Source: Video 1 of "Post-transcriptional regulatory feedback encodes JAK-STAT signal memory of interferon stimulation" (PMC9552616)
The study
The authors use live-cell confocal microscopy and mathematical modelling to study how mouse macrophages respond, through JAK-STAT signalling, to interferons given continuously or as pulses of different dose, timing and type.

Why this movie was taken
It is part of the basic description of the reporter line under continuous stimulation. The cells are a clonal line of immortalized mouse bone marrow-derived macrophages (iBMDM), given 100 ng/ml IFN-γ at time 0 and kept in it. Panels: top left, AmCyan-H2B (cyan, histone, marks nuclei); top middle, STAT1-tagRFP (red, shows where the constitutively expressed STAT1 fusion is); top right, a greyscale view that appears to be transmitted light (not stated in the caption); bottom left, Venus-STAT6 (yellow, STAT6 fusion); bottom middle, apparently the merge. The printed clock runs from 0 to 434.59 min over 55 frames, about 8 min apart (the methods give 5 min). Scale bar 20 µm. 40x oil objective.

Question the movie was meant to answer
Does the amount or location of STAT1-tagRFP in the cells change during continuous IFN-γ, and if so when and for how long?

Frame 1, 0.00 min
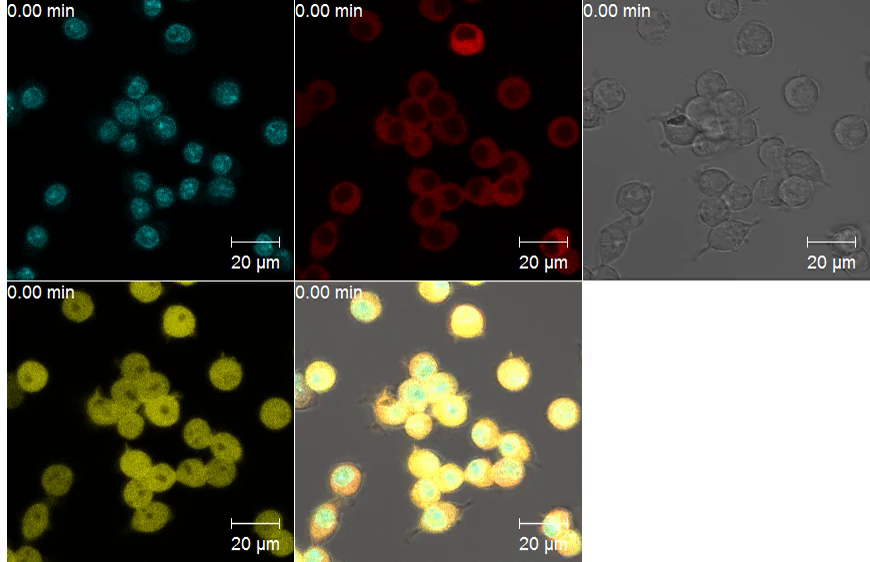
These macrophages carry the machinery to sense IFN-γ, and at time 0 their STAT1 is still at rest. From other work, IFN-γ brings its two receptor chains together at the plasma membrane. The receptor-bound kinases JAK1 and JAK2 then phosphorylate STAT1, and the STAT1 dimers bind importin-α5, enter the nucleus and switch on genes such as Irf1 and Socs1. Nuclear phosphatases return STAT1 to the cytoplasm, while SOCS1 restrains the JAKs, so constant ligand need not give a constant response. The experiment asks how long STAT1 stays nuclear under that ligand. Because the fusion is expressed constitutively, a change in its amount would not simply report the IFN-driven induction of the native Stat1 gene.

STAT1-tagRFP now forms a cytoplasmic ring around a darker nucleus in nearly every cell, matching the H2B-marked nuclei, so little activated STAT1 has accumulated there. One cell is much brighter than its neighbours, so expression varies even within a clone. Venus-STAT6 fills cytoplasm and nucleus almost evenly, sparing small spots that are probably nucleoli; STAT6 is known to shuttle without stimulation, and it responds mainly to IL-4 and IL-13, making it a useful comparison. The cells are mostly round, some clustered, with only a few short protrusions.

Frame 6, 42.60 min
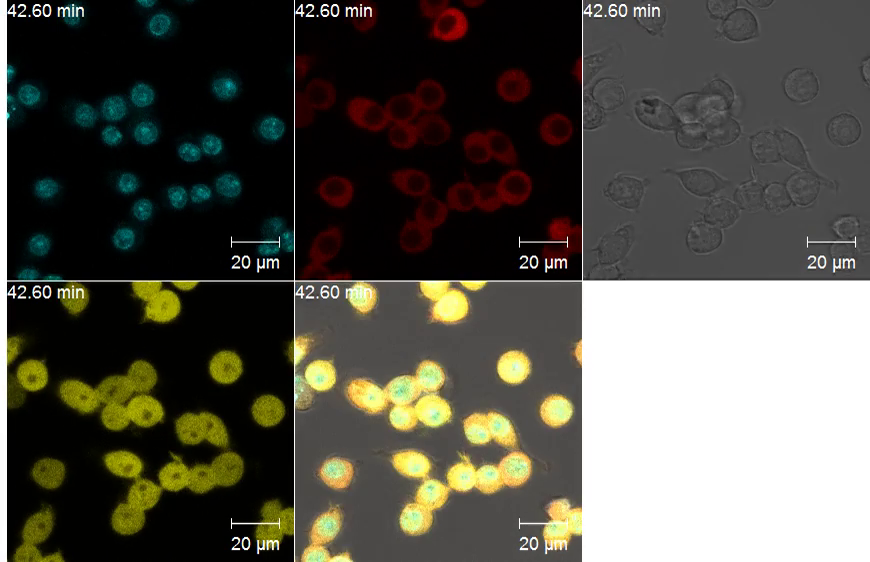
After about 43 min in IFN-γ, STAT1 has not visibly moved into the nucleus. Nearly every cell still holds STAT1-tagRFP in a cytoplasmic ring around a darker, H2B-marked nucleus, at about 0.7 times the cytoplasmic level, as at the start. In HeLa cells, STAT1-YFP import is barely detectable for 20 min after IFN-γ and then accelerates (PMC3220678), so this lag is notable. Probably only a small share of this abundant fusion pool is phosphorylated so far, import is still balanced by export, or the tagged protein enters slowly. The exposure time is also uncertain: the step from 32 to 42.6 min lasts longer than the regular 8 min, and transmitted light drops by about a tenth across it. The dish or microscope was probably handled then, and IFN-γ may have been added or mixed at that moment.

The cells are alive and motile: one macrophage stretches into a spindle by 24 min, and the central cluster loosens as an edge cell elongates outward. Without untreated cells, this crawling cannot be credited to IFN-γ. Venus-STAT6 stays spread through nucleus and cytoplasm, as expected without IL-4.

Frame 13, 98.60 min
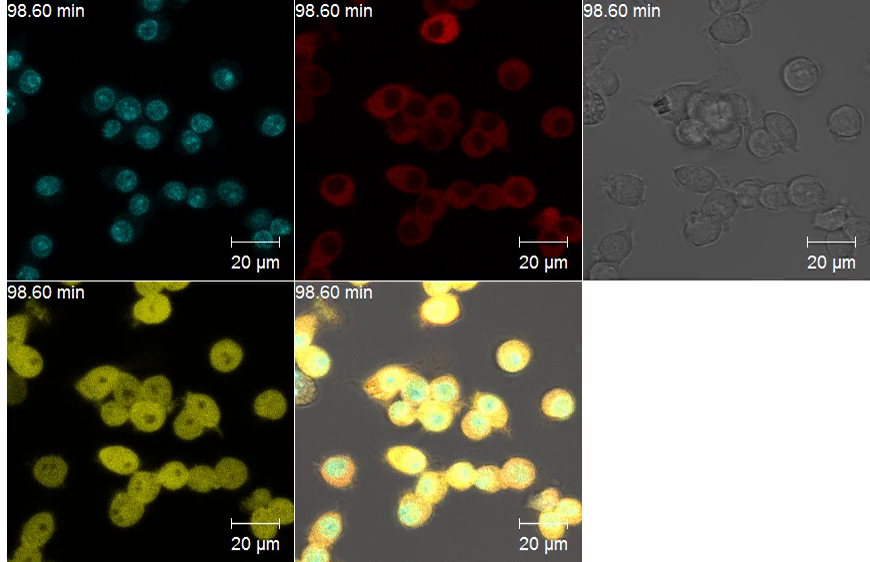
The macrophages go through the second half of their first 100 min in IFN-γ without gathering a visible nuclear pool of STAT1. STAT1-tagRFP still rings a darker nucleus in most cells, most clearly in the brightest one. In some dimmer cells the ring is less distinct, but their nuclei do not brighten, and a slight fall in signal, perhaps bleaching, could explain that. In HeLa cells the fastest import of STAT1-YFP is over by about 70 to 100 min (PMC3220678), so these cells are slow if the ligand really arrived at clock zero. A small phosphorylated fraction hidden within the unphosphorylated fusion pool would look like this, but so would a wave that is simply delayed. Venus-STAT6 keeps its even distribution.

Cell shape changes faster than STAT1 location. One macrophage keeps a long trailing process until about 83 min, then retracts it and rounds up within 8 min, probably by detaching its tail and contracting actomyosin. The central cluster has stayed together, so its earlier loosening was temporary.

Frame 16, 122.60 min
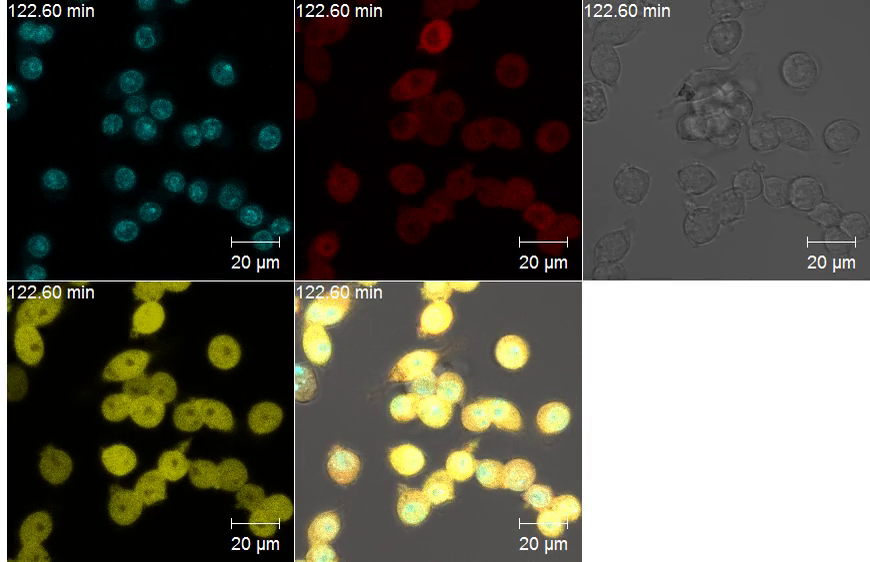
STAT1 is now entering the nucleus in most of these macrophages. The dark STAT1-tagRFP centre still stands out at 106.6 min, fades in many cells by 114.6 min, and by 122.6 min the H2B-marked nuclei are about as bright as the cytoplasm. One cell at the edge of the field even shows a clearly brighter nucleus. Small dark spots, probably nucleoli, are left where the ring's hollow used to be. H2B stays sharp and Venus-STAT6 stays even, so a focus shift is unlikely.

Probably phosphorylated dimers are now imported faster than they are dephosphorylated and exported. Total STAT1-tagRFP does not clearly rise, so this looks like redistribution rather than synthesis.

The near-synchrony suggests a shared trigger, perhaps IFN-γ reaching the cells later than clock zero, for example at the interruption between 32 and 42.6 min. Even then entry would lag by about 70 min or more. A slow intracellular step common to the clone is also possible, and the movie cannot separate them.

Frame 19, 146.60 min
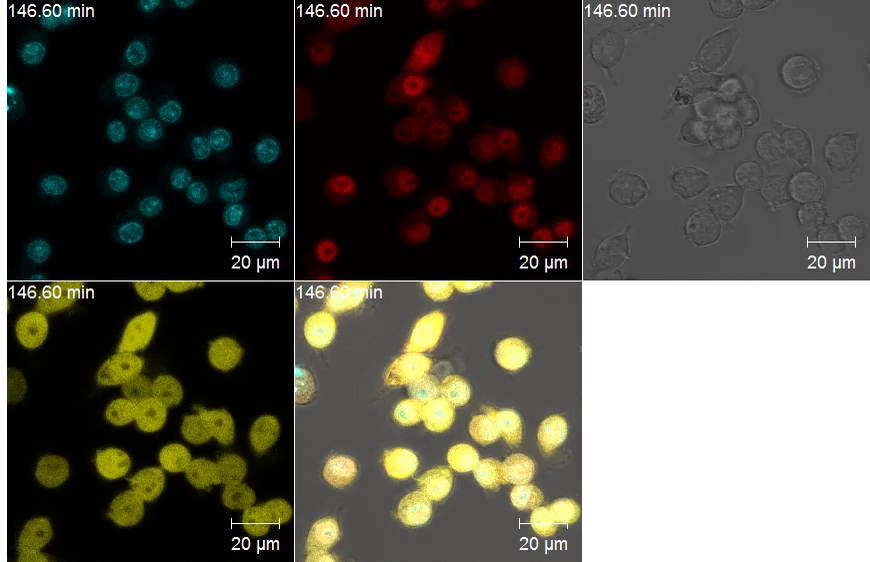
STAT1 has gone from evening out across the nuclear envelope to concentrating inside the nucleus, so import is now clearly outpacing export. At 130.6 min more than half of the macrophages, led by the early cell at the edge of the field, already have nuclei brighter than their cytoplasm. Nearly all join by 138.6 min, at about twice the cytoplasmic level, and by 146.6 min most show bright STAT1-tagRFP over the H2B-marked nucleus, with a dimmer cytoplasm and dark spots that are probably nucleoli.

The cytoplasm dims as the nucleus brightens, which supports redistribution of existing protein. A large share of the fusion pool is therefore moving, probably as phosphorylated dimers, with DNA binding perhaps helping retain them.

The cells began nearly together but diverge in pace: the brightest cell and a round isolated one still show weaker nuclear contrast. Differences in receptor, JAK or STAT1 levels could explain this. Venus-STAT6 gains no matching nuclear enrichment, so the import is selective for STAT1.

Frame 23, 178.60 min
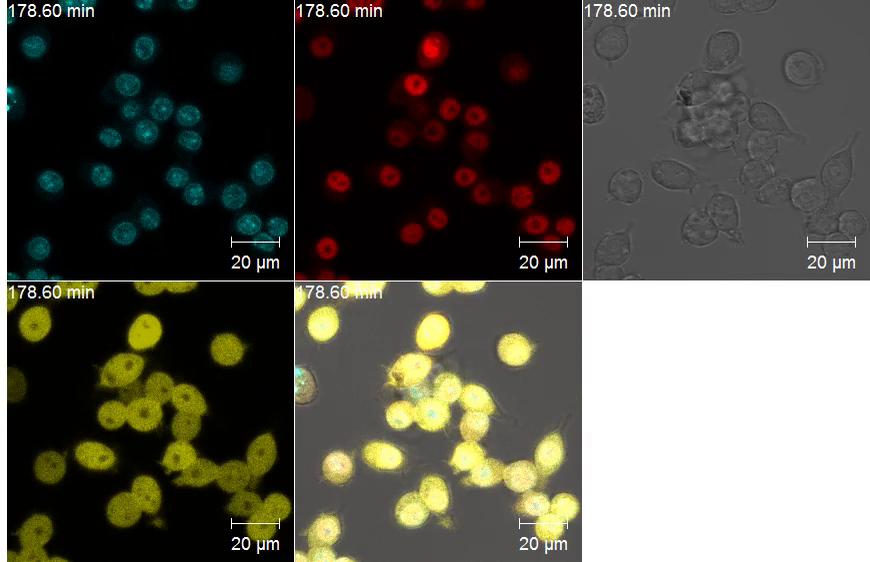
These macrophages have completed most of the STAT1 shift and are now holding it in the nucleus. STAT1-tagRFP contrast sharpens through 154.6 and 162.6 min and levels off from about 171 min at roughly five to six times the cytoplasmic level. By 178.6 min most cells show a bright H2B-marked nucleus, dark probable nucleoli and very dim cytoplasm. This plateau need not mean static protein: probably import and export now balance, with STAT1 still cycling through dephosphorylation and rephosphorylation. Any SOCS1 feedback has not yet visibly emptied the nucleus, about an hour after entry began.

The brightest macrophage catches up, its nucleus standing out from 162.6 min while its cytoplasm stays visibly labelled. Perhaps its larger STAT1 pool takes longer to activate and import. The round isolated cell also concentrates STAT1 over its nucleus by 154.6 to 178.6 min, although its H2B is soft, so its nucleus probably lies partly out of focus. One granular cell cut by the field edge has kept STAT1 diffuse from the start; it may be dying or unable to respond.

Venus-STAT6 stays even. A neighbouring pair crawls up to the cluster, one cell trailing a tail, so motility continues during STAT1 retention.

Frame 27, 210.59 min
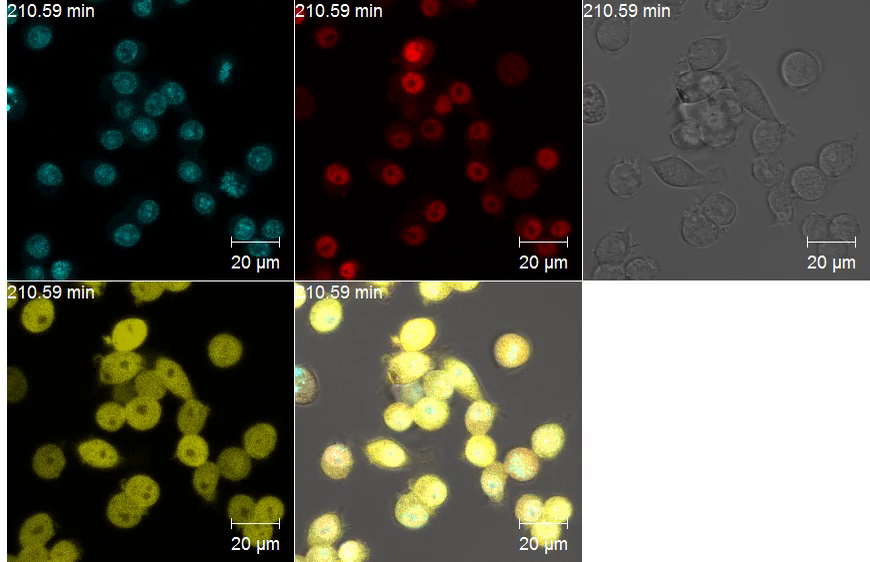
Two macrophages have entered mitosis, and their STAT1 has spread through the whole cell, while the interphase cells still hold it in the nucleus. In one cell beside the lower chain, H2B breaks into irregular condensed chromosomes at 194.6 min, as STAT1-tagRFP goes from nuclear to diffuse and dim. The round isolated cell still concentrates STAT1 centrally at 186.6 min but is diffuse at 194.6 min; its chromosomes appear at 202.6 min and form a narrow plate, probably metaphase seen edge-on, by 210.6 min.

Probably the nuclear envelope has broken down, letting STAT1 mix with cytoplasm. This is not a sign of SOCS1 feedback or regulated export. STAT1 shows no clear enrichment on the chromosomes, so most of it is not firmly bound there; its earlier nuclear accumulation probably depended mainly on the envelope and import. Neither cell has divided yet.

Elsewhere nuclei stay strongly STAT1-positive, still about four times the cytoplasmic level about 90 min after entry began, but contrast is slightly below its peak, so the plateau may already be ending.

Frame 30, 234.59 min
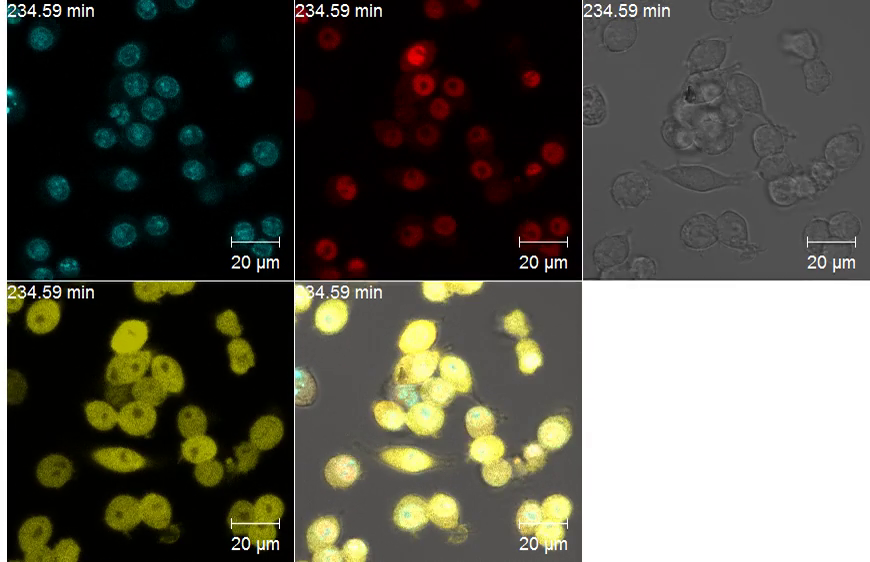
Both mitotic macrophages have divided, and at least one daughter of each has already reloaded STAT1 into its new nucleus. In the isolated cell, the metaphase plate gives way to two separated chromosome masses and a cleaved cell body by 218.6 min, with STAT1-tagRFP still diffuse. The cell beside the lower chain is also dividing. One daughter there shows STAT1 over its small, compact H2B mass by 226.6 min, and an isolated-cell daughter clearly does by 234.6 min. Their sisters' H2B is too faint, probably out of focus, to judge.

This return within about 8 to 16 min supports envelope breakdown as the cause of the dispersal. Probably the envelope re-formed and importins took up STAT1 that had stayed phosphorylated or was phosphorylated anew. Venus-STAT6 does not concentrate in these nuclei, which argues against general protein uptake.

Interphase cells still hold nuclear STAT1 almost two hours after entry began, but less of it: their nuclear signal is down by nearly a fifth from its peak, while the dim cytoplasm has barely refilled. The unresponsive granular cell hardly dims over the same time, so bleaching alone is unlikely; probably some STAT1 is leaving the nucleus and spreading thinly. A central cluster cell condenses its chromosomes at 234.6 min.

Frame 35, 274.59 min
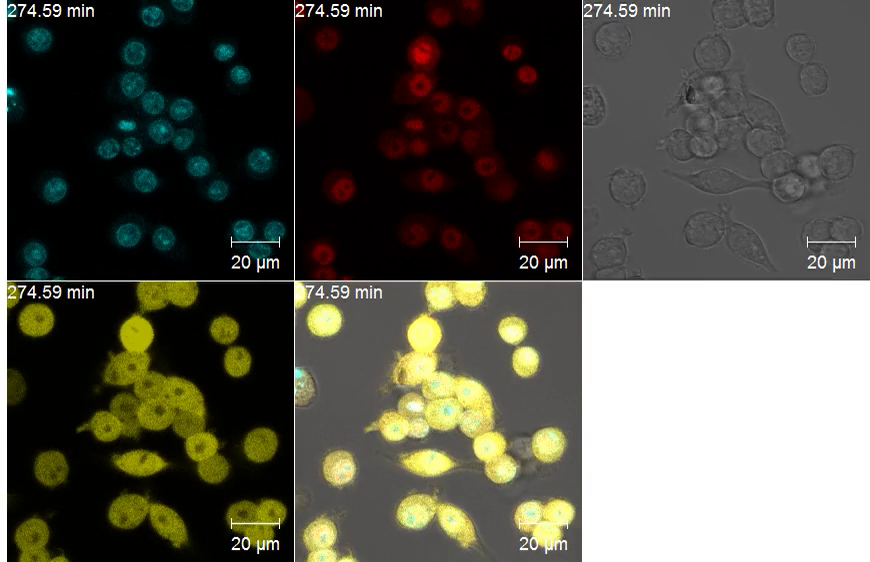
STAT1 is still nuclear in most of these macrophages about 2.5 h after entry began, and a third division repeats the disperse-and-reload cycle. The central cluster cell that condensed its chromosomes forms a metaphase plate by 242.6 to 258.6 min, while STAT1-tagRFP is dim and diffuse. By 266.6 min STAT1 covers a compact H2B mass, and by 274.6 min both daughter nuclei carry it. Both daughters of the isolated cell, now in focus, hold nuclear STAT1 too. Import competence and, probably, phosphorylated STAT1 are therefore inherited by sisters or quickly restored under continuous IFN-γ.

The plateau is over. Across interphase cells the nuclear-to-cytoplasmic ratio of STAT1 has fallen to about half its peak, as nuclei dim and a faint cytoplasmic haze returns, for example in the lower pair. Bleaching alone would not fill the cytoplasm, so dephosphorylation and export are probably gaining, perhaps through SOCS1; cell flattening could also contribute. One lower-chain cell has gone furthest: its nucleus was STAT1-positive until about 219 min, blurred as neighbours crowded it, and now has sharp H2B but little STAT1 contrast. It did not divide, so it has lost its pool early. Venus-STAT6 stays broadly even.

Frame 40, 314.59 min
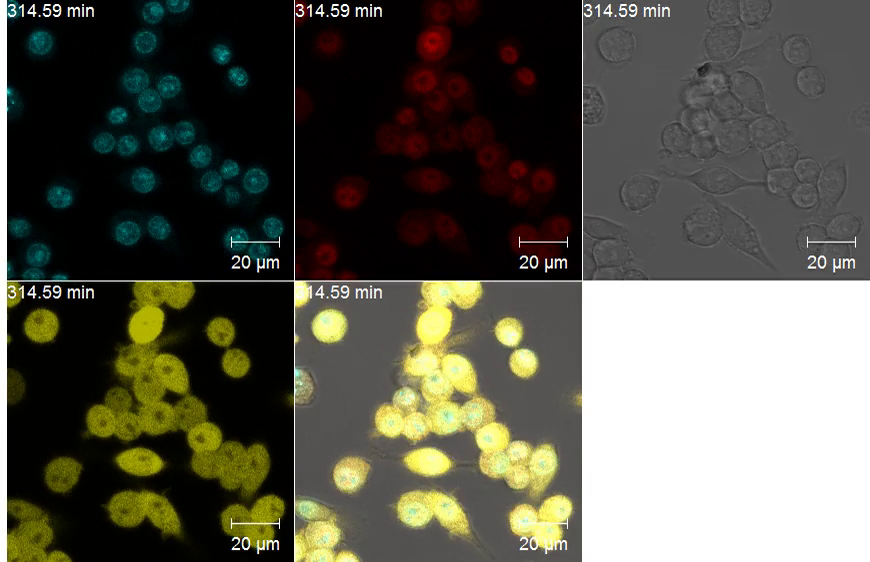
The macrophages are gradually losing nuclear STAT1 contrast about 3.3 h after entry began, although IFN-γ is still present. In the lower pair, the nuclei fade toward cytoplasmic level, most clearly in the rounder cell, and the spindle cell's nucleus stands out less from its hazy cytoplasm. H2B stays sharp in these cells, so the change is unlikely to be focus. Bleaching could dim the reporter but would not even out its distribution, so dephosphorylation and export probably now outpace import, perhaps as SOCS1 limits JAK activity.

The decline is slow and uneven. The brightest macrophage, several cluster cells and both daughters of the isolated cell keep clear nuclear STAT1. In the lower chain, small nuclei come into focus from 298.6 min as cells settle, and one is strongly STAT1-positive by 306.6 min. It may be the previously unseen sister, but its lineage is uncertain. The neighbour with diffuse STAT1 stays diffuse, while Venus-STAT6 remains broadly even.

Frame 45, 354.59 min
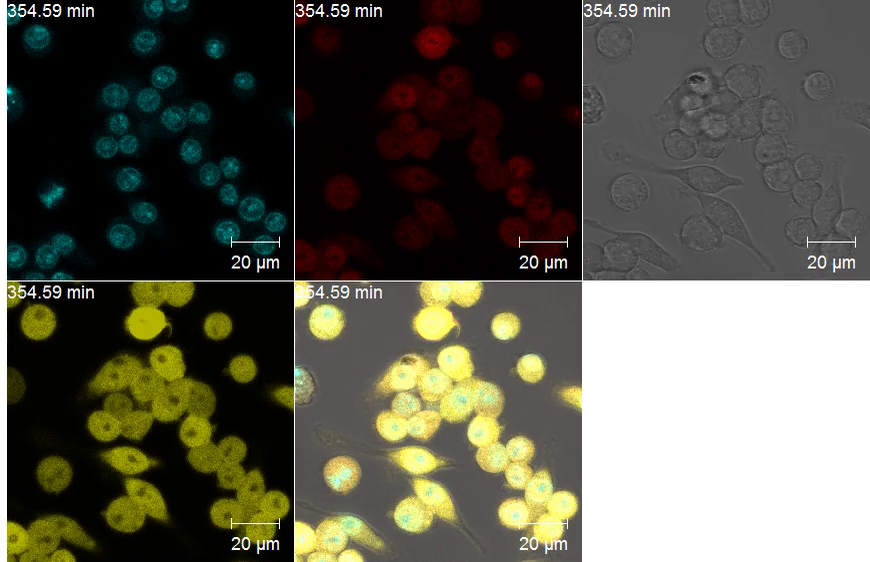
Nuclear STAT1 keeps draining slowly about 4 h after entry began, under continuous IFN-γ. In many cluster cells and the lower pair, STAT1-tagRFP now lies almost evenly across nucleus and cytoplasm, although H2B stays sharp. The label also dims overall, so bleaching or protein loss may contribute, but neither alone explains the evening out. Export after dephosphorylation probably still exceeds import. No dark nucleus has generally returned, so the cells have not reached their resting pattern. The small lower-chain cells and a cluster cell that is spreading outward keep clear nuclear STAT1, so the decline remains unsynchronised.

A solitary macrophage left of the spindle cell loses its STAT1 for a different reason: it enters mitosis. Its nuclear contrast weakens at 330.6 min and is gone by 338.6 min, and H2B marks condensed, plate-like chromosomes by 346.6 min. It has not divided by 354.6 min. Envelope breakdown probably explains this loss.

The spindle cell withdraws its process from the lower chain while keeping the opposite one extended. Venus-STAT6 stays broadly even.

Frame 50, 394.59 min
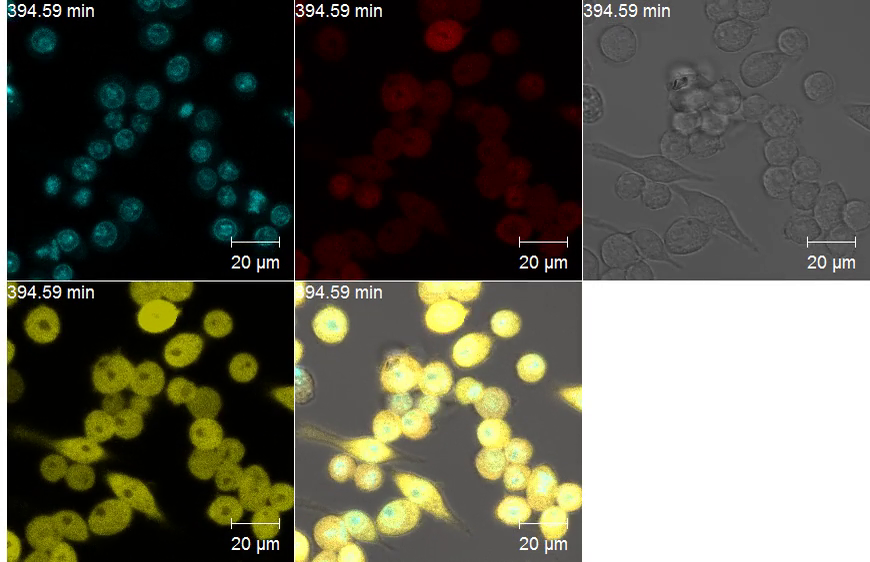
Even cells that held out are now losing nuclear STAT1, about 4.5 h after entry began. The brightest macrophage shows STAT1-tagRFP nearly even across nucleus and cytoplasm, and the isolated cell's daughters have faded to about twice the cytoplasmic level. The ongoing dimming may include bleaching, but redistribution probably means export after dephosphorylation still exceeds import. The resting dark nucleus has not generally returned, but one macrophage just below the lower chain now has a nucleus darker than its cytoplasm for STAT1 while STAT6 stays even, so it has probably gone furthest back toward rest.

The solitary mitotic macrophage divides by 362.6 min with STAT1 still diffuse. By 370.6 min both daughters concentrate it over compact H2B, so import remains functional and some STAT1 is probably still phosphorylated. Their contrast is weaker than in the earlier daughters and softens by 386.6 to 394.6 min. Weaker JAK activity could explain that, but nuclear expansion also dilutes STAT1.

A cell right of the central cluster condenses its chromosomes by 370.6 min and has probably divided by 394.6 min, with no clear sister in focus. Condensed, plate-like H2B shows two more cells in mitosis, in the lower chain and the lower-left group. Venus-STAT6 stays broadly even.

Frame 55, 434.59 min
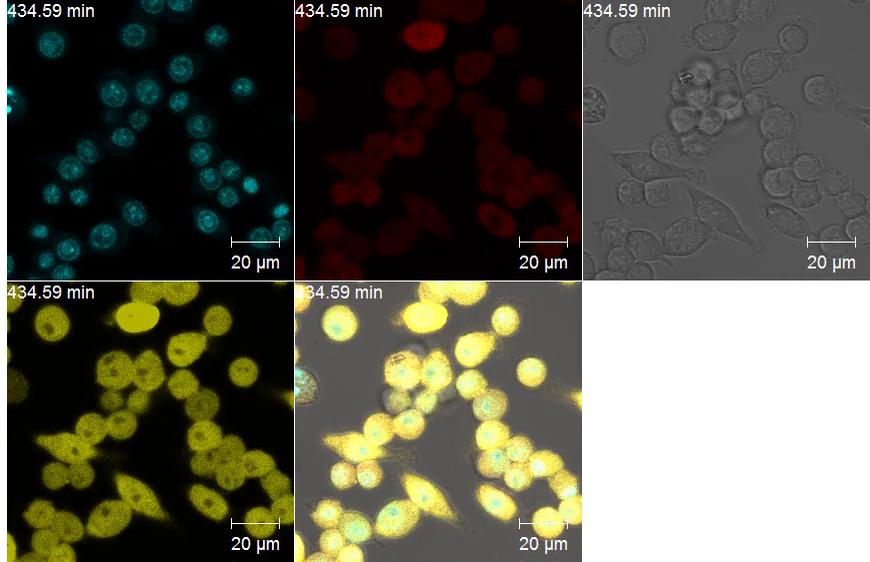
These macrophages end the movie with most STAT1 released from the nucleus despite continuous IFN-γ, but mostly not fully back at rest. STAT1-tagRFP is nearly even in most cells, including the brightest, while the isolated cell's daughters keep a modest nuclear excess. One macrophage below the lower chain has regained a dark nucleus, at about 0.7 times its cytoplasm, close to the resting ratio at time 0; its STAT6 is even, so this is more than a nucleolus. Probably JAK activity is now too low to sustain net import, perhaps through SOCS1, though the movie measures neither.

The two late mitoses finish. The lower-left cell's chromosomes separate by 410.6 min, and a daughter concentrates STAT1 by 418.6 min, then softens. The lower-chain cell goes from metaphase plate to anaphase by 418.6 min with STAT1 diffuse; by 426.6 min both compact daughter nuclei carry STAT1 at nearly twice the cytoplasmic level. Import still works, and some activated STAT1 remains to reload, though contrast is lower than in the first divisions.

Across the movie, STAT1 entered from about 115 min, peaked at about 170 to 190 min, and declined gradually from about 200 min. The reporter ends about a third dimmer, which bleaching could explain, because an edge cell that never relocated STAT1 dims by a similar fraction.

